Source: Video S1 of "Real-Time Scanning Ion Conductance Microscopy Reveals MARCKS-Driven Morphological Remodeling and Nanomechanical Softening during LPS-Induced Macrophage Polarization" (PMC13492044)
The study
The authors use scanning ion conductance microscopy (SICM), in which a glass nanopipette scans a living cell using ion current without hard contact, to follow shape and mechanics of immortalized mouse bone marrow-derived macrophages (iBMDMs) with and without the bacterial product lipopolysaccharide (LPS).

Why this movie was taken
It is the untreated control, one live cell with no LPS, scanned repeatedly at room temperature; a companion movie shows an LPS-treated cell. There is no fluorescent marker. Left panel: topography, colour giving height z from 0 (teal) through black and orange to 10 µm (yellow). Right panel: elasticity (Young's modulus E) of the same cell, from 1 Pa (black) through blue, green and yellow to 5000 Pa (red), on a non-linear scale. The text gives about 9 min for a typical 30 × 30 µm scan and about 2 h of monitoring; no clock is printed. Scale bars 5 µm.

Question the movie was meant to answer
How do the shape, height and elasticity of an untreated macrophage behave over repeated scanning?

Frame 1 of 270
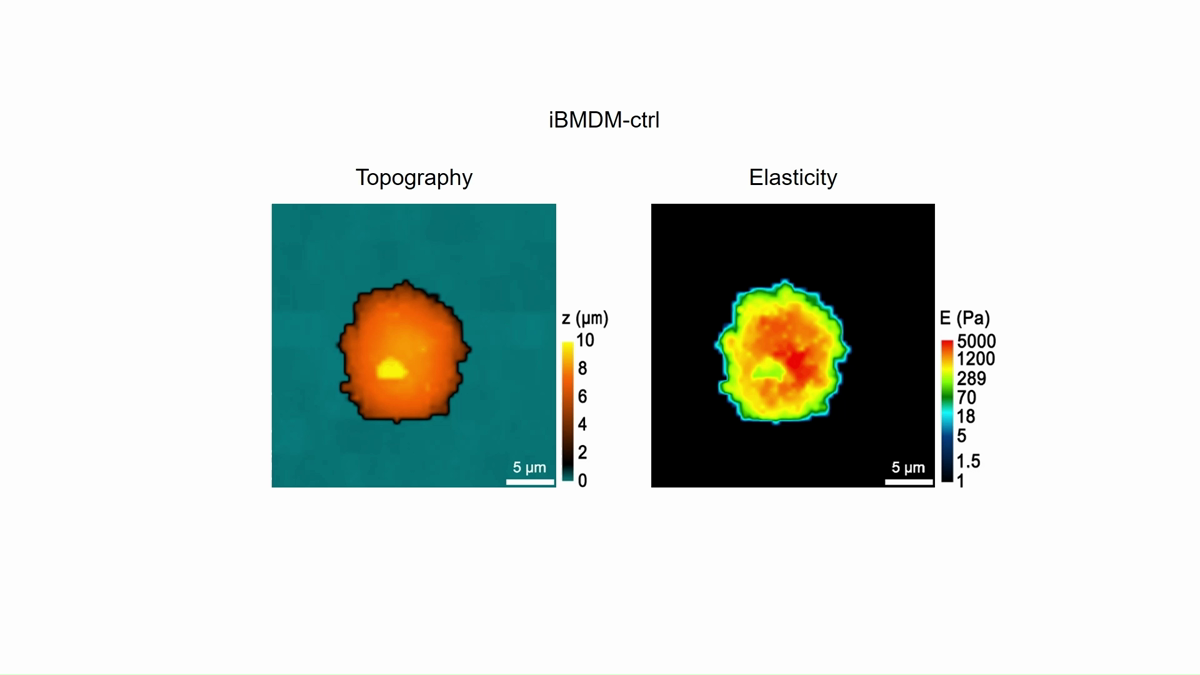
This is one resting macrophage from an immortalized mouse bone marrow line, with no LPS to trigger Toll-like receptor 4. Its shape and stiffness depend on an actomyosin cortex under the plasma membrane, adhesions to the dish, and the nucleus and cytoplasm beneath. In other work, macrophages ruffle and take up fluid by macropinocytosis constitutively, without added growth factor (PMC4823870), and LPS can drive spreading and cytoskeletal change. Repeated scans of this cell show how much an unstimulated macrophage changes by itself, at room temperature, where motility is probably slowed.

The cell starts compact and rounded, about 14 µm across and mostly 6–8 µm tall, with a centre near 8 µm, short irregular projections and no broad flat lamella, so it is attached but little spread. Its centre is stiffest, mostly 1–3 kPa with an off-centre peak above 4 kPa, perhaps reflecting dense cortical actin or the underlying nucleus. The margin falls to tens or hundreds of pascals, although steep edges can bias SICM stiffness.

A patch about 3 µm wide rises to 9–10 µm yet reads only about 250–600 Pa, against roughly 1–3.5 kPa around it. It is probably a soft ruffle or bleb with little cortical support; its straight lower border suggests it may have changed, or tracking slipped, between scan lines.

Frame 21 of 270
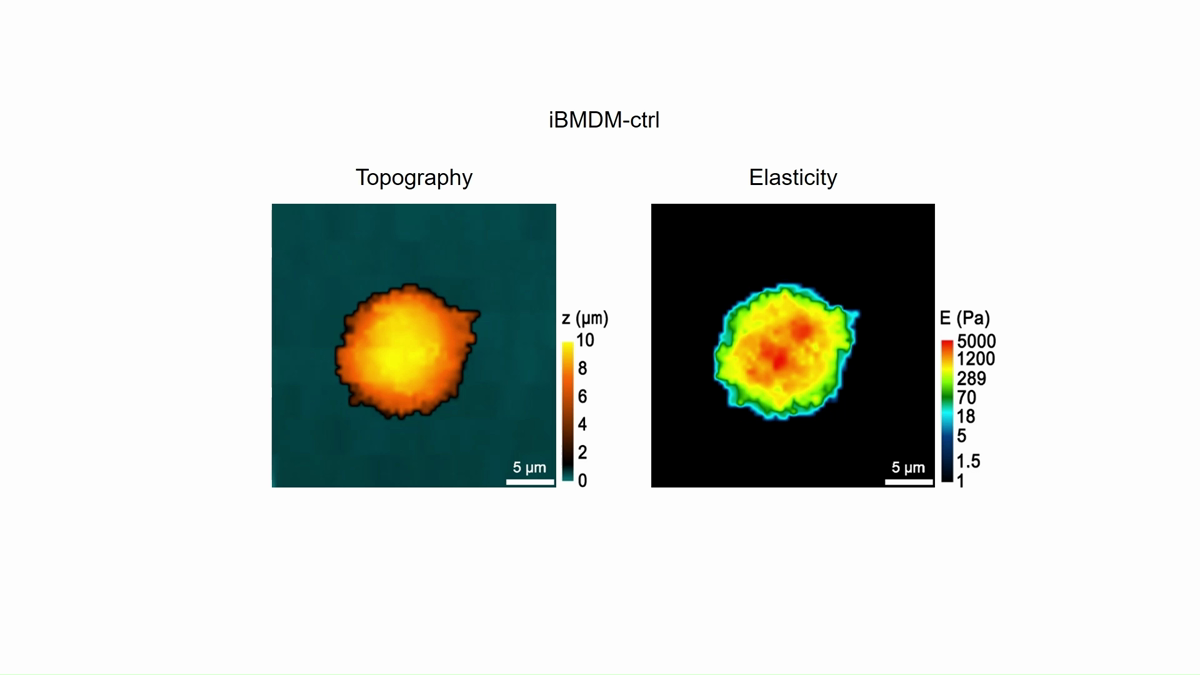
The macrophage has heaped its body into a taller dome while keeping nearly the same footprint, about 14 µm across. Its centre, about 8 µm high before, now reaches about 9.5 µm and slopes to a thinner margin. The dish also reads about 0.3 µm higher, so roughly a quarter of that gain is baseline drift. Cortical actomyosin tension probably pulled cytoplasm inward and upward; swelling, or a height error in the first scan, could also contribute.

The edge has been remodelled too: the flat lower border is now rounded, and a pointed projection about 2 µm long has appeared on one flank, probably actin-driven or a retraction remnant.

The body became taller without stiffening. The single off-centre peak has given way to two stiff foci within a softer surround, and the area above about 1.2 kPa has shrunk by some 40%. Stronger cortical tension alone would be expected to stiffen the surface, so redistribution of cytoplasm, or thinning of the cortex over the raised dome, may be part of the change. The isolated soft patch is gone, and the tall centre now mostly reads 1–2 kPa, so that patch was transient, whether a ruffle, a bleb or a tracking slip.

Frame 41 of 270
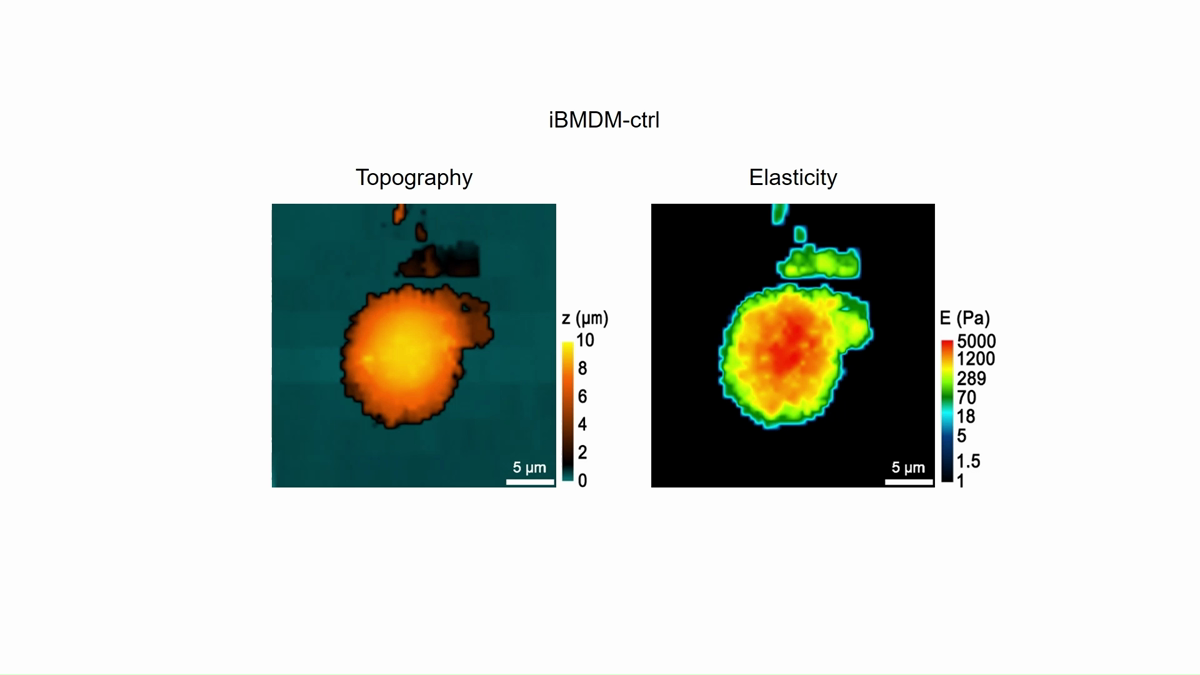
The macrophage has extended a low, soft lobe from the flank that carried the pointed projection, while its body stays tall and stiffens. The lobe reaches about 3 µm beyond the body, stands only 3–4 µm high and mostly reads 100–300 Pa. This is probably an actin-driven protrusion, favouring that explanation for the earlier point over a retraction remnant; a bleb remains possible.

The body's centre is near 9 µm, about half a micrometre lower than before, while the dish level has hardly changed, so the body itself has settled slightly. Its two stiff foci have merged into one broad central zone of several kilopascals, and the area above about 1.2 kPa has doubled. Greater cortical tension or actin density could explain this without LPS. Slope can influence SICM stiffness, but added height cannot be the reason, because the cell stiffened as it became lower.

Separate soft patches now lie beyond the cell, including a strip about 8 µm long and only 1–2 µm high. Its straight lower edge lies on a border between scan bands, which suggests something moving between bands, perhaps a transient protrusion or loose material, so the patches cannot be counted as spreading.

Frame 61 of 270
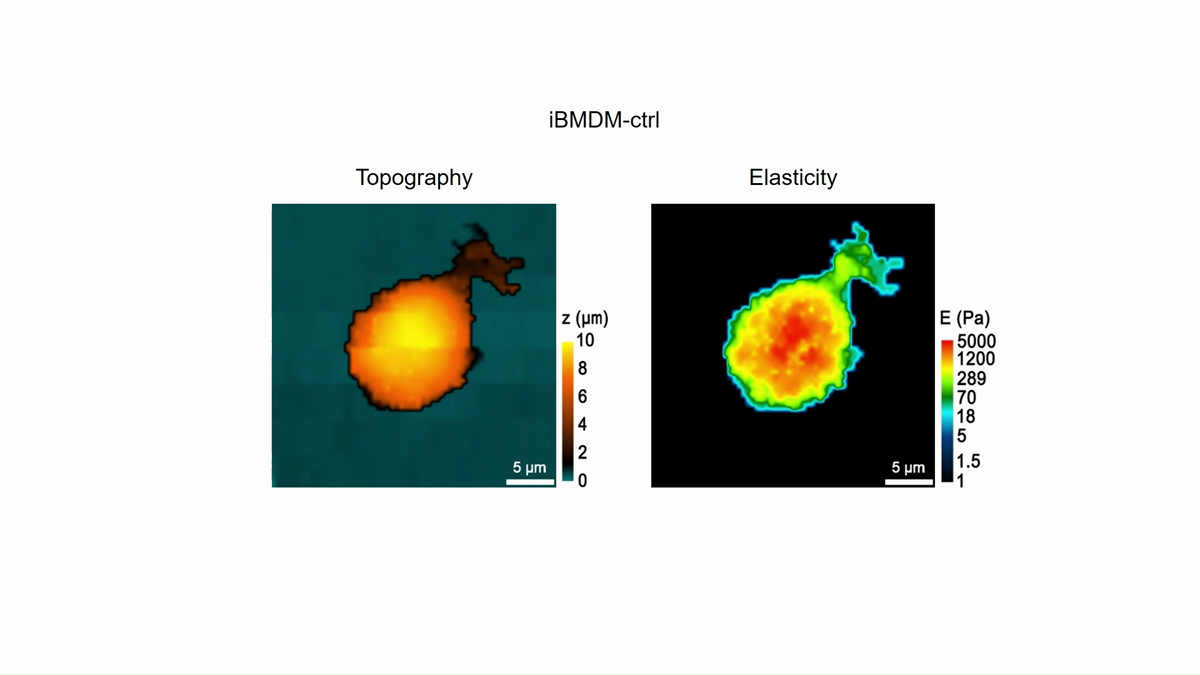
The macrophage has replaced its broad flank lobe with a branched arm farther along the same side, showing that it keeps reorganizing its edge without LPS. The arm reaches about 7 µm from the body through a narrow neck and ends in several short fingers. It stands only about 1–3 µm high; the neck reads around 100–300 Pa and the fingers mostly tens of pascals. This shape favours actin-driven protrusion over a bleb, probably with little contractile cortex at the tips, although thin edges can bias stiffness. The old lobe has withdrawn or shifted, leaving a small soft nub lower on the flank.

The detached patches are gone. Because the arm partly overlaps the former strip, that strip may have been a protrusion caught moving, though loose material is still possible.

The body keeps its size but its centre lies about 1 µm closer to the arm, so traction through the arm may be drawing it that way; slight stage drift could also contribute. Its several-kilopascal core persists but is more patchy. A faint straight step in height crosses the body along a scan-band border, so it is a product of the scanning order and not a cell structure.

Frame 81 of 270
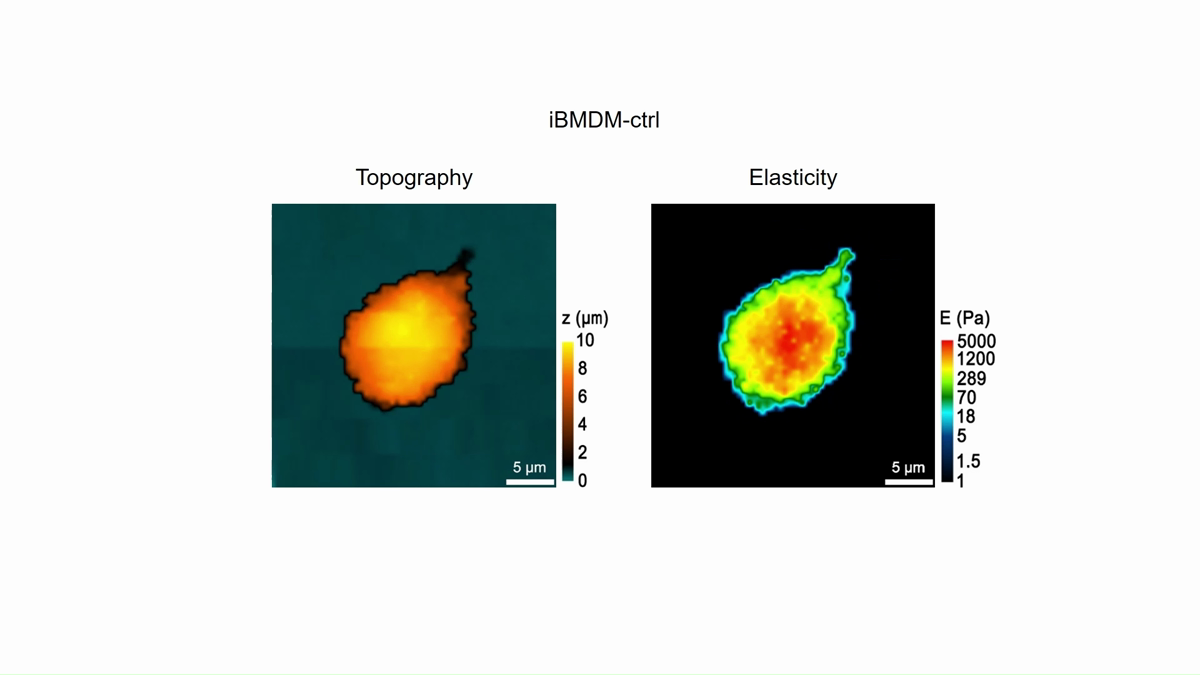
The macrophage has withdrawn most of its branched arm, so that protrusion was a transient probe and did not lead to spreading. The side fingers are gone and only a thin stalk about 2–3 µm long remains, 1–2 µm high and roughly 70–200 Pa. Probably the finger tips failed to form lasting adhesions, their actin disassembled, and myosin pulling drew the membrane back; the frames cannot separate these steps.

The body has bulged toward the stalk, making the cell teardrop-shaped. This shoulder stands about 4–6 µm high but mostly reads only a few hundred pascals, so cytoplasm probably filled the arm's base without building a stiff cortex there. The small flank nub has been absorbed into the outline, and a thin soft fringe now borders the opposite, lower side.

The centre still peaks near 9 µm and keeps its patchy several-kilopascal core. So far, this unstimulated cell remodels its edge readily while its tall, stiff centre persists.

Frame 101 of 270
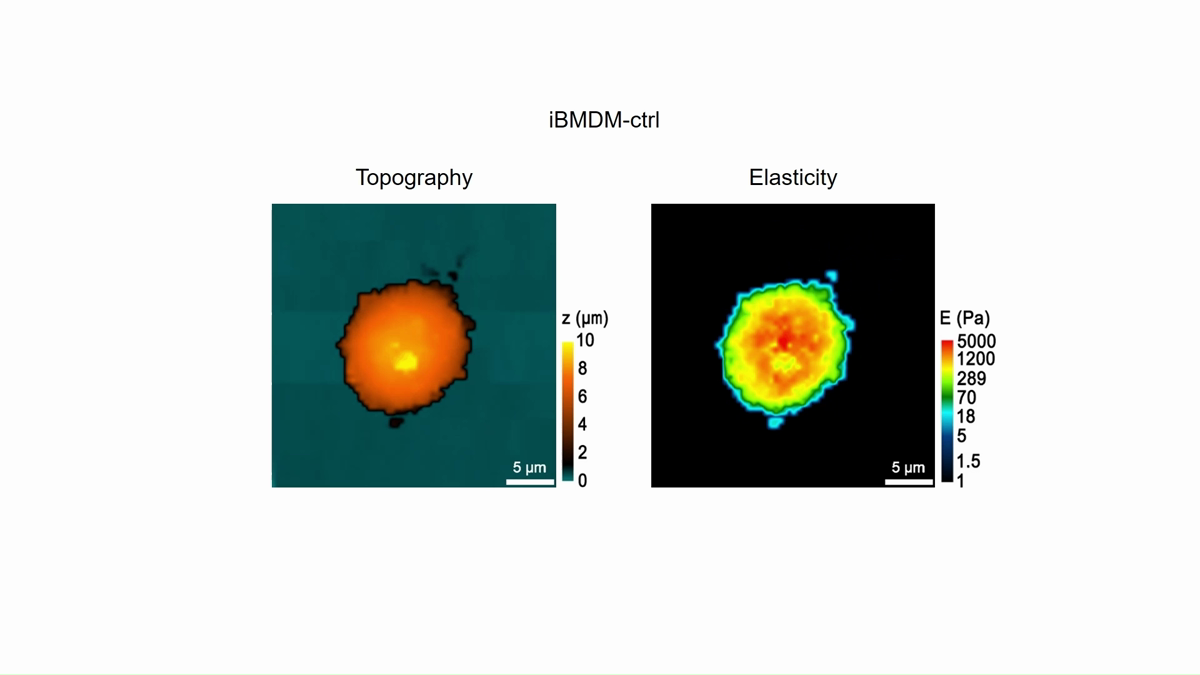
The macrophage has finished pulling in its arm and rounded up to a nearly circular body about 14 µm across. The shoulder at the arm's base has been absorbed. Low, soft specks, some barely above the dish, lie near the stalk's former path, so they are probably adhesive membrane remnants or retraction fibres. Another speck beside the lower margin may be a broken piece of the soft fringe or loose debris.

The body has also flattened, its centre falling from about 9.4 to 8 µm, without a wider footprint. A dish baseline lower by just over 0.1 µm explains only a little of this. The volume under the measured surface drops by roughly a tenth, so the cytoplasm was not simply spread sideways; true volume loss or a height error could explain it.

A knob about 2–3 µm wide rises to 9–10 µm yet reads only around 400–800 Pa, softer than the kilopascal core around it. It is probably a bleb or ruffle. Its resemblance to the first scan's tall, soft patch, also seen when the body was low, makes a real transient feature more plausible there. The stiff core persists, but its stiffest zone has shrunk and become patchier.

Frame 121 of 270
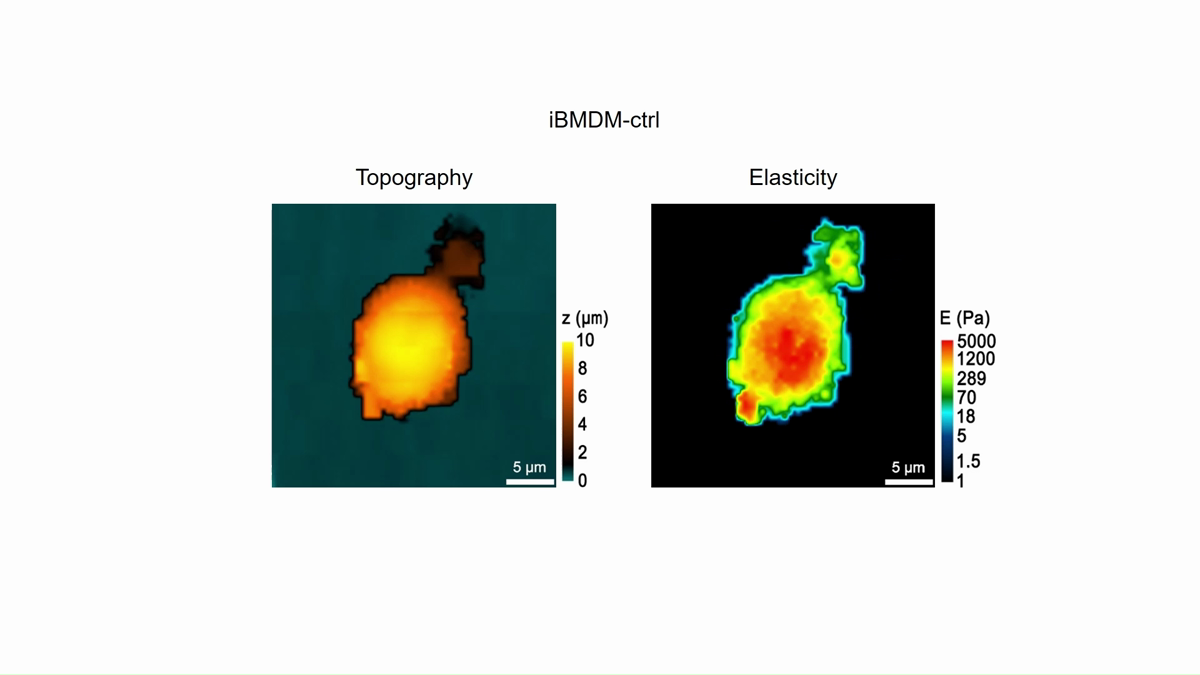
The macrophage has sent out a new protrusion from the site where it withdrew its arm, so that part of the edge probably kept its actin machinery or some membrane attachment. The lobe reaches about 6 µm out, over the former specks, on a narrow neck. It stands only about 2–3 µm high and mostly reads 50–300 Pa, with a focus near 1 kPa. It is stiffer than the earlier soft fingers, perhaps because its actin is denser or better anchored.

The body has narrowed across to about 12 µm and lengthened toward the lobe, while heaping back up from about 8 to 9.6 µm, and its several-kilopascal core has enlarged. A slight baseline rise explains little of this; renewed actomyosin contraction is likely, so the earlier flattening was reversible. The soft knob is no longer distinct.

Roughly opposite the lobe, a projection about 2 µm wide and 7 µm tall reads about 1–3 kPa. Its flat top and straight sides, ending on a border between scan bands, suggest the cell moved during the scan, so neither its height nor its stiffness can be taken as a contractile rear; some extension there is still likely.

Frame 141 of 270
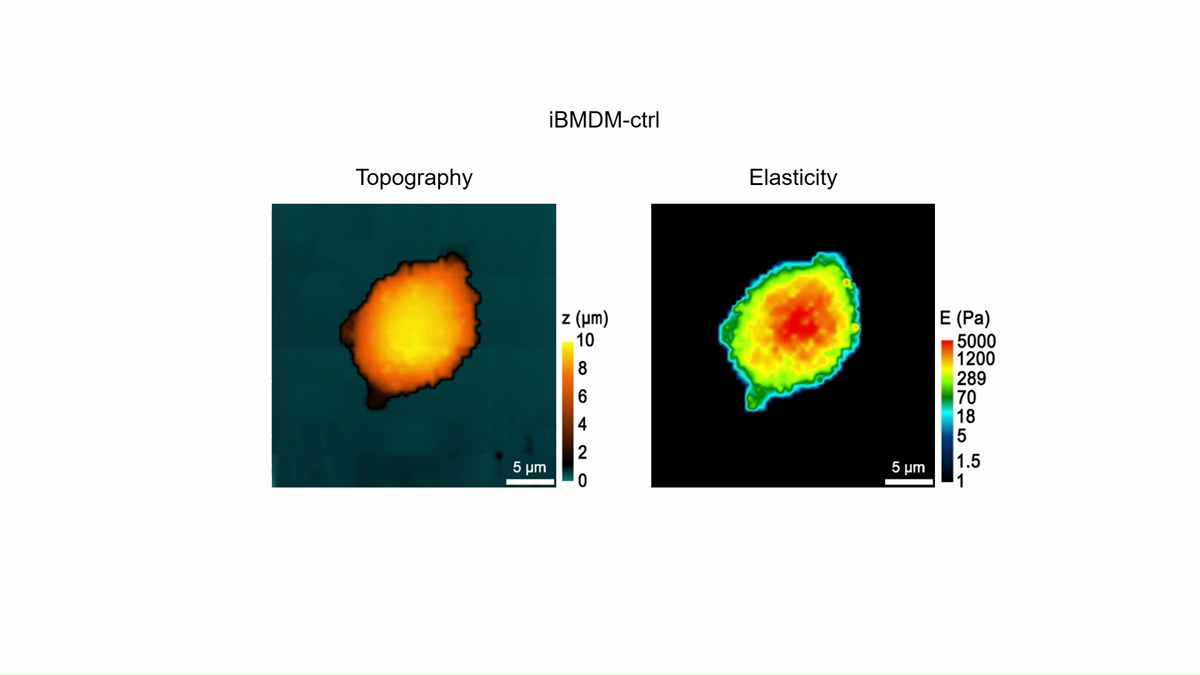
The macrophage has shifted its body about 2 µm toward the lobe it sent out earlier, a larger move than the slight approach seen with the first arm and the best sign so far of a protrusion leading the cell. The lobe's outer part is gone, leaving a small soft nub, while the taller body fills its base; part of the lobe was probably retracted and part absorbed as cytoplasm moved in. The opposite margin has drawn in by about 2 µm.

The projection at that rear has shortened by about 1.5 µm at its tip and dropped from about 7 µm to 1–3 µm, and from a kilopascal or more to tens to about a hundred pascals. It may now be a retraction tail still stuck to the dish. Because its tip moved the same way as the body, it does not by itself exclude stage drift; the lobe's withdrawal and the changed outline are the cell's own. Its earlier height and stiffness were transient or a scanning artefact.

The body's centre is still near 9.4 µm. Its stiff core has moved with it, by about 3 µm, with a smaller stiffest zone, so core and body probably move as one mechanical unit.

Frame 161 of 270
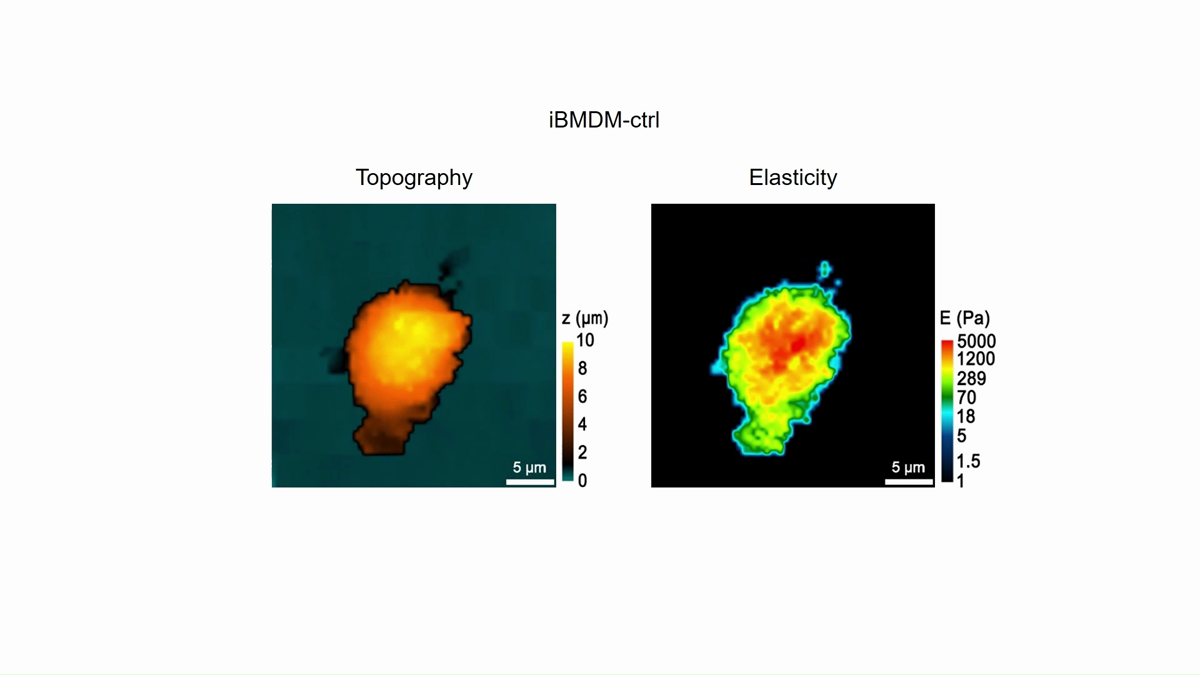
The macrophage has reversed direction, sending a new lobe from its supposed rear while withdrawing from the side it had begun to follow. The narrow tail has become a lobe about 6 µm wide, and its tip lies nearly 5 µm farther out. It is 2–4 µm high and mostly reads 70–300 Pa, stiffer than the tail. It is probably a protrusion filled with actin and cytoplasm, so the tail's site was not just a passive leftover; its flat end lies on a border between scan bands, so the tip may have been cut off by motion during the scan.

Opposite the lobe, the margin has drawn in about 3 µm, leaving low, soft fragments near the former nub, probably adhering membrane. They lie within about 1 µm of the specks left when the first arm was withdrawn, so the dish has probably not drifted far and the body's move there and back is its own.

The central height is still about 9.2 µm, while the body and its several-kilopascal core have both shifted almost 3 µm toward the lobe. The core has become smaller and patchier. Body and core apparently still move together, but without LPS the cell has not kept a stable front.

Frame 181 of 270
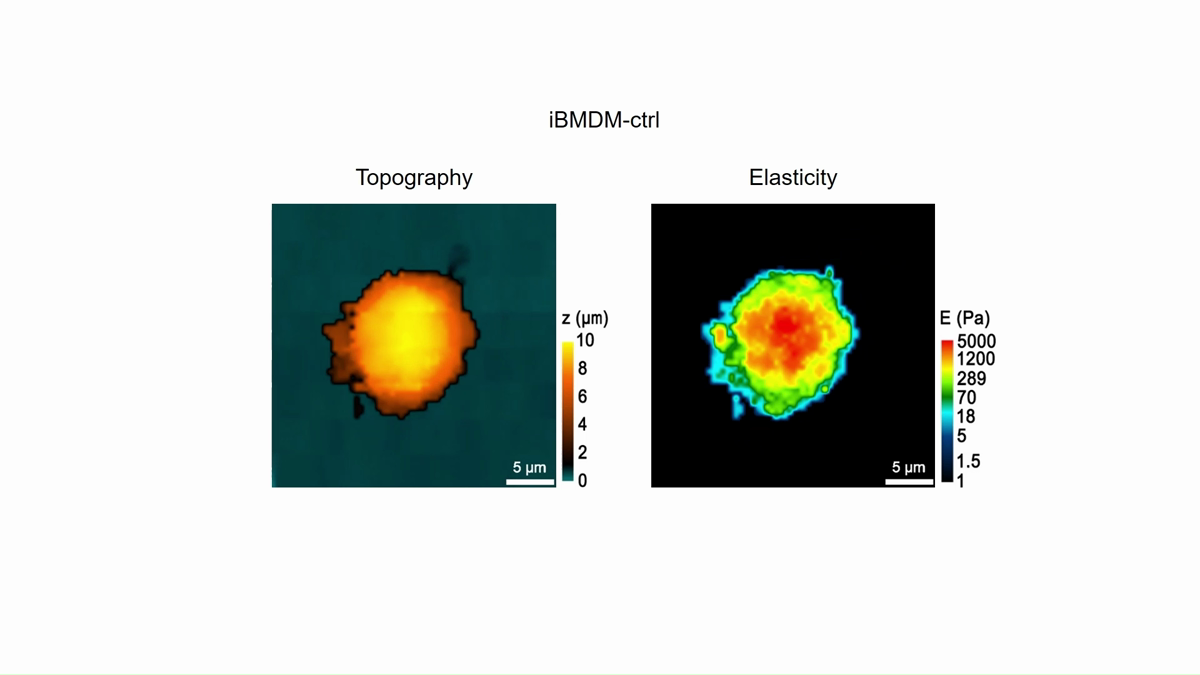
The macrophage has pulled in the lobe it extended last time and rounded up again, so this second reversal also failed to set a lasting front. The lobe's side of the margin has drawn back about 4 µm, leaving a low, soft speck near its former base, probably adhering membrane. The opposite margin has edged out about 1.5 µm, back to the fragments left there.

The body has heaped into a broader dome at nearly 10 µm, the top of the scale, with little baseline change. Its several-kilopascal core has regrown, with the area above about 1.2 kPa up by some 40% and its stiffest zone nearly doubled, and it has shifted about 1 µm away from the lost lobe. Actomyosin contraction probably drew cytoplasm back over the nucleus, although height can influence the stiffness reading.

On one flank, a small soft nub has grown into a ragged fringe 2–3 µm wide and 2–4 µm high. It mostly reads tens of pascals, suggesting a thin ruffle; its focus near 1 kPa could be denser actin or an edge artefact.

